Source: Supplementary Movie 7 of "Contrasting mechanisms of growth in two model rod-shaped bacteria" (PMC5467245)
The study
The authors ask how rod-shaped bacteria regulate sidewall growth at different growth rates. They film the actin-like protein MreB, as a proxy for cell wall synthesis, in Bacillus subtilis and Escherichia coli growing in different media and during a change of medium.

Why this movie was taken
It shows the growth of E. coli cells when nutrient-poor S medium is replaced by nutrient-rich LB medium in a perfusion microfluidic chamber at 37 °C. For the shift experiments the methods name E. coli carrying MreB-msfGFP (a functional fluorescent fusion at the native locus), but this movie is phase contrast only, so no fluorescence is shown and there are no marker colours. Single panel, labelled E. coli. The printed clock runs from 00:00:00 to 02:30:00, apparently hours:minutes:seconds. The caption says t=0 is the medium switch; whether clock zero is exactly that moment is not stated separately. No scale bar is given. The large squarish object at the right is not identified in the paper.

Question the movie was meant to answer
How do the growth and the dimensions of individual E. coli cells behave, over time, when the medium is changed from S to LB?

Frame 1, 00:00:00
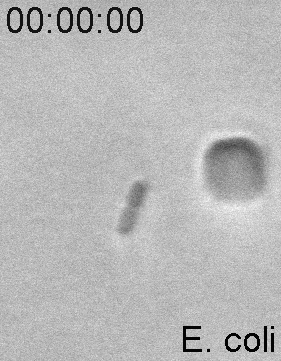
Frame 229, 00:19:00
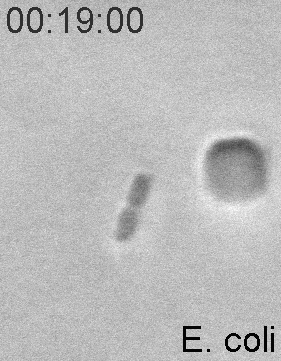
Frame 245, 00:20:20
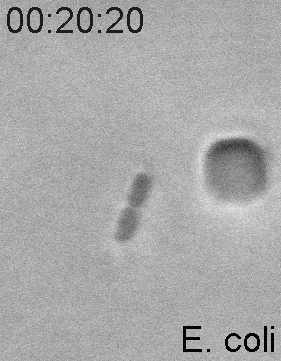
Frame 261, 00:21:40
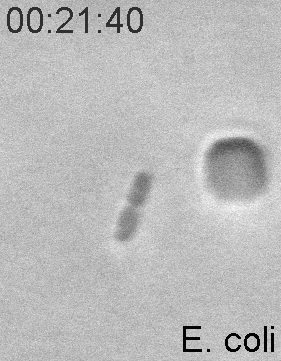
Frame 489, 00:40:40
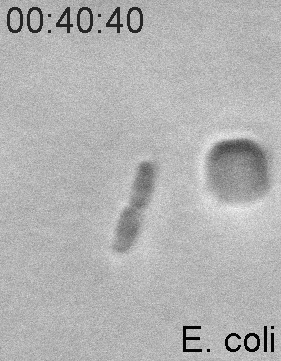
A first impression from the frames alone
Volume growth may jump early and stay nearly steady while new surface is redirected from girth to length. The notes read length alone, and its doubling time falls from about 55 to about 30 min over the first hour. The sisters also widen by roughly 10-15% in the first 19 min and by nearly another tenth by 40 min, then stop widening just as elongation quickens. Treating each as a cylinder and combining these rough values (length x width squared) gives a volume gain of roughly 55-60% in each 19-min window. That is a near-constant volume doubling of about 30 min from the start, with no gradual acceleration in the first hour. The slow rise in elongation could then be partly geometric: fast mass growth first inflates girth, and sidewall synthesis later turns the same growth into length. This would weaken the reading that ribosome build-up alone sets the early time course. Width is squared and only a few blurred pixels change, so the error is large.

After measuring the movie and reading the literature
Bacteria widen at once when food improves
In this movie two sister E. coli cells (2 of 2) began widening at once after a switch to rich medium, so their combined estimated volume grew at close to the rich-medium rate from the first ten minutes while lengthening sped up only later; the source paper already plots the widening and fast growth as averages.

Moved from poor to rich medium, E. coli must grow faster and become wider. The first reader proposed that volume growth jumps at once and that girth takes the gain before length does. I measured both founding sisters, two cells in one movie without pre-shift frames; cause cannot be tested here.

Early widening is seen in 2 of 2 cells: half-maximum width rises from 15.0 to 16.8 to 18.7 px and from 15.2 to 18.1 to 20.6 px at 1, 19 and 39 min, and a capsule fit agrees. The pillar keeps its sharpness, constant-width synthetic rods show no false widening, and B. subtilis widens only 2-5% at comparable times, though it later reads wider when cells touch. With a fixed grey threshold, however, the upper cell gains only 4% by 20 min, and it has not stopped widening at 49 min.

Pair volume grows at 1.2-1.8 /h in the first 10 min across four method versions, two to three times the published poor-medium rate, and three of the four show no acceleration to 41 min. The cells differ: the lower never accelerates, while the upper accelerates in three of four versions. The handover to length is weaker than it first looked. Capsule lengths quicken in both cells, but neck-independent tip-to-tip length rises only from 0.71 to 0.82 /h by 41 min, and the aspect ratio is flat in the first 10 min in only about half of the versions.

The source paper holds most of this. Its text reports immediate widening and rapid growth-rate increase, its Methods derive growth rate from a cylinder volume, and Supplementary Fig. 13 shows width rising steadily and growth rate climbing from about 1.2 to 1.8 /h in 20 min, then flat. That contradicts a strictly constant rate from time zero. It does not show the order within cells.

That order is known in kind. Shi and colleagues describe widening-dominant growth turning to elongation-dominant growth as E. coli leave stationary phase. Kitahara and colleagues summarise E. coli work in which widening after an upshift makes volume outrun surface.

The challenge to ribosome build-up does not follow. Volume is not mass: a crude, uncalibrated darkness proxy accelerates from about 0.8 to 1.4 /h, nearer surface than volume, and Shi and colleagues' explanation is itself ribosome-first.

Verdict: early widening and fast early volume growth hold for these two cells; the redirection is suggestive and the mass inference unsupported. Mostly reported or known.

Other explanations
1. Optical inflation of width: about 10% for the whole effect, about 40% that it exaggerates the first 20 min. For: upper-cell depth falls 71 to 66 and fixed-threshold width gains 4%. Against: stable pillar, near-flat early B. subtilis, the paper's own widening.

2. Gradual volume acceleration over about 20 min, hidden by measurement error: about 40%, compatible with early widening. For: Supplementary Fig. 13c; upper cell in three of four versions. Against: lower cell in four of four; pair in three of four.

3. Elongation does not really speed up before 40 min, so there is little early handover from girth to length: about 35%. For: tip-to-tip rate rises only 0.71 to 0.82 /h and the lower cell's tip-to-neck rate does not rise. Against: capsule lengths of both cells, upper tip-to-neck length, and all later windows.

4. Osmotic swelling at the switch: about 5%. Against: width drifts up over 40 min without a step; medium osmolarity was not examined and a step before frame 1 cannot be excluded.

5. Ordinary newborn shape change: about 5%. Against: synthetic rods; gain matches the steady-state width difference.

6. Mechanisms, untested here: surface following mass so that volume runs ahead (about 50%; darkness proxy), or volume-first allocation with delayed surface (Shi and colleagues). The movie cannot separate them.

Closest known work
Nearest opened: PMC8009875 (Shi and colleagues 2021, passages read). E. coli leaving stationary phase grow in a widening-dominant mode that turns elongation-dominant by about 60 min; surface lags volume by about 10 min, explained by allocation to cytoplasmic components such as ribosomes first. Same kind of sequence; differs in starting from stationary phase.

PMC5467245 (source, opened): same shift; population width and growth rate plotted; no within-cell length rate.

PMC9437589 (passages read): B. subtilis, but summarises E. coli work in which widening 'for example after a nutrient upshift' makes volume grow faster than surface and density drop. The E. coli original (PMC8364103) could not be opened.

PMC6742476 (passages read): simulated upshift lowers newborn aspect ratio for a time; theory.

PMC8209047 (passages read): single-cell volume growth changes within minutes of an upshift but takes about 2 h to settle; no width split in passages read.

PMC10163005 (passages read): theory; no width result in passages read.

Left as new: at most the minute-scale order of girth and length within two exponentially growing cells, which is method-dependent.

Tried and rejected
An earlier claim of exactly constant aspect ratio in the first 10-20 min was withdrawn after the neck-independent check. A 3D optical-thickness fit did not converge (blur at bound, implausible widths) and was discarded. Inflection-point width too noisy. Tip-to-neck splitting fails in several frames after about 42 min. Capsule fit is used later, but its halo length sat at a bound until about 53 min, and results after 50 min are weak. Profile widths after 50 min mix cells. Skeleton width is for comparing species only. PMC8364103 not openable. Searches 20, 23, 24 and 31 gave no closer case.

